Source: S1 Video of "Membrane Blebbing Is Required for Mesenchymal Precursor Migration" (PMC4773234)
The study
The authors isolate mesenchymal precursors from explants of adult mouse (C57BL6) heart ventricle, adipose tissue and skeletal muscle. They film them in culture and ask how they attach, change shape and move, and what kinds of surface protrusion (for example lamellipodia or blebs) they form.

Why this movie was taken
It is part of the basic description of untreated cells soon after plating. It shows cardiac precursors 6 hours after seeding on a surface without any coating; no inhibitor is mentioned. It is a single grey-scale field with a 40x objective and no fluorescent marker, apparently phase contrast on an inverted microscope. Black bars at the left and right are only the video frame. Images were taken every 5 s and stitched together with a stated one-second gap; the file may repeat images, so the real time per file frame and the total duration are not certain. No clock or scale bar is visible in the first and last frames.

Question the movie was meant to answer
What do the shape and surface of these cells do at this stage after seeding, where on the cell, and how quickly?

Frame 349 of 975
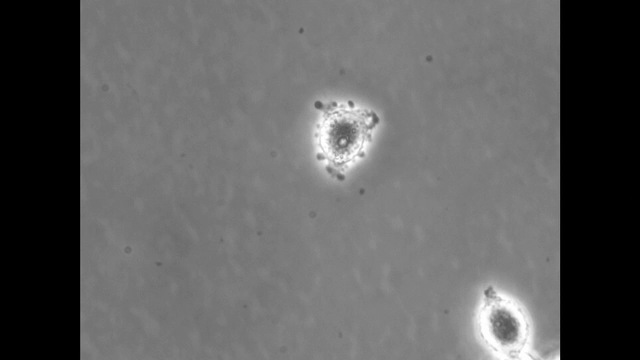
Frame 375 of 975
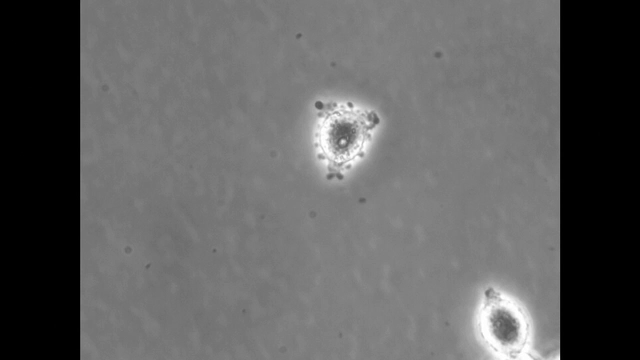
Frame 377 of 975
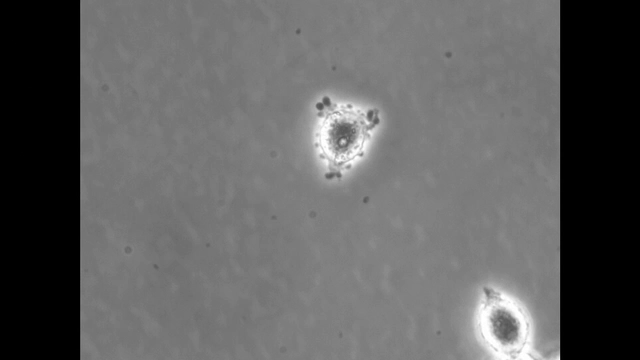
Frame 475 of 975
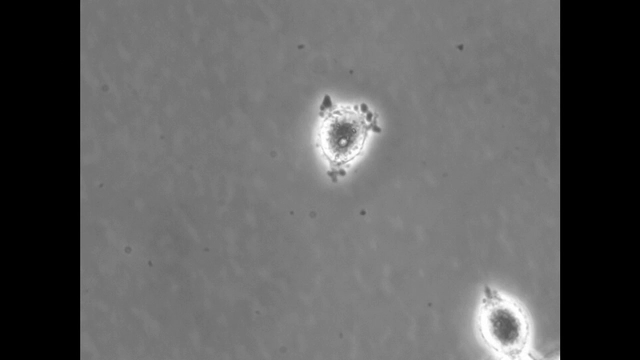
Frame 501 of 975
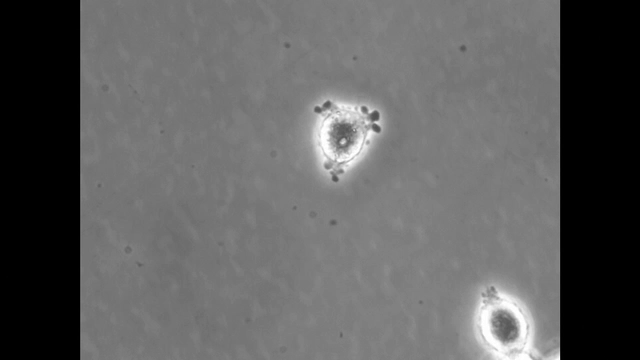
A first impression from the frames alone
Slow change of the cell edge: beaded flanks become smooth, taut arcs and the narrow end is drawn into a neck. Seen: around frames 201-390 the flanks carry many small knobs and the body is oval. From about 501 they are smoother. By 752-835 a thin, nearly straight edge line runs from one broad corner to the narrow end, which tapers into a paler neck. The notes treat the body as unchanged, so this slower change sits beneath the fast bleb turnover. Established: adherent cells held at a few points often form tensed edges between them. Inference: the corners may be becoming attachment points, with actomyosin tension smoothing the edges between them and confining blebs to the corners. This could be the first step from a blebbing cell to a polarised attached one, without a lamellipodium. A small focus change could sharpen the edge line.

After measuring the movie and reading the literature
Blebs pause on one cell's sides
In about three minutes of filming, one freshly plated heart precursor cell grew a short burst of small surface bubbles along its sides and then almost stopped, leaving smoother sides and a slightly flatter right edge, while bubbling continued at three corners that were there from the start.

The tests that would settle the cause cannot be run here: there is no contact, actin or myosin signal, and no other movie opened shows cells at 6 h. What follows concerns one cell.

The first reader saw beaded sides become smooth, taut arcs, and a narrow end drawn into a neck, and suggested corners turning into attachment points. The movie supports part of the description.

The file holds 39 distinct images, about 190 s at the stated interval. The background does not move and a second cell keeps its edge detail, so drift or a common focus shift is unlikely.

The beads are small blebs. They are scarce on both sides in images 1-5, arise mostly in images 6-15, are nearly absent in images 19-36, and one returns on the left at image 37. The sides therefore pass from nearly bare to beaded to bare. The pause of about 110 s is longer than random starts usually give, but rests on few events and a test chosen afterwards. Blebs stay at three of three corners in all 39 images, with no gain as the sides clear. Fig 1A appears to show the same cell, already cornered.

The right edge is the part that may go beyond bleb loss. Its line strengthens and ends flatter than a circular arc, though convex. It keeps flattening in images 20-39, when hardly any knobs cross it, which counts against my reading. On the other side, the edge lies within about 1-2 px of its position before the burst; at the six angles never near a knob, the line strengthens in mid-movie but weakens again at the end; and the left edge shows no curvature trend. The neck is weak: width falls at one of three levels, and the narrow end does not lengthen.

My preferred account is ordinary variation in bleb starts on an already cornered cell, exposing its edge. Added tension on the right side is not excluded. Cells at 24 h in S2 and S3 have smooth sides with blebs at their ends from the start, and one S5 cell gains corners over 2 h, so the end state is usual.

The authors describe generalized blebs at 6 h and polarized blebs at 24 h, and discuss adhesion as an opponent of blebbing; S2 Fig adds only fields and percentages. Edge-specific control of blebbing is known, as is spreading between a few protrusions. Longer films of many 6 h cells, with interference reflection and actin markers, would show whether quiet sides predict attachment.

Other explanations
1. First reader's reading: corners become attachment points and actomyosin tension smooths edges between them (about 28%). For: right flank flatter than circular and still flattening when knob-free; smooth sides with end blebs in 24 h cells; F-actin along sides in fixed cells. Against: all three corners are present from image 1; edge stays convex; left side does not follow; a knob returns; no adhesion, actin or force signal.
2. Local flattening or tilt changing phase contrast at the right edge (about 11%). For: one-sided, interior detail falls slightly. Against: the line's shape changes too.
3. Focus, drift, bleaching or file artefact (about 3%). Against: background fixed, second-cell edge steady, brightness only 89 to 86; repeated frames removed before measuring.
Vimentin-rich edges suppressing blebs (PMC10778383) could underlie bare flanks; untestable here.

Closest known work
Nearest opened: PMC10778383 (passages): blebbing biased to cell edges lacking vimentin, with quiet and active edges in the same HT1080 cell. Same: edge-specific quiet; differs: induced blebs, vimentin imaged. PMC4773234 (source, opened): population change from generalized to polarized blebs; not followed in one cell. PMC6310885 (opened, passages): anisotropic spreading by several short lamellae separated by concave edges; here the edge is convex, with blebs and no lamellae seen. PMC5532237 (opened, passages): contour partly predicts bleb sites in Dictyostelium, favouring concave regions; compatible, not tested. PMC4714978, PMC8391736 (abstracts only): tensed actin bundles or arcs. Left as new: only the minute-scale burst and pause of flank blebs between persistent corner clusters in one untreated cardiac precursor.

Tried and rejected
Light-smoothing edge trace was noisy before image 19 because blebs diverted it; repeated with temporal averaging and a chord measure, still partly affected. Averaged edge radii for images 1-5 jump near 55-65 deg, where the line is faint. Halo area and circularity were dominated by blebs, no clear trend. Threshold LoG>2 carried background on the right flank; thresholds 3-6 all keep the burst and pause. First drift correction (2.75 px) exceeded the measured nucleus shift of about 1.6 px; checks used a corrected value. Left-flank line contrast in a check was unusable; left never-knob test had 2 angles.

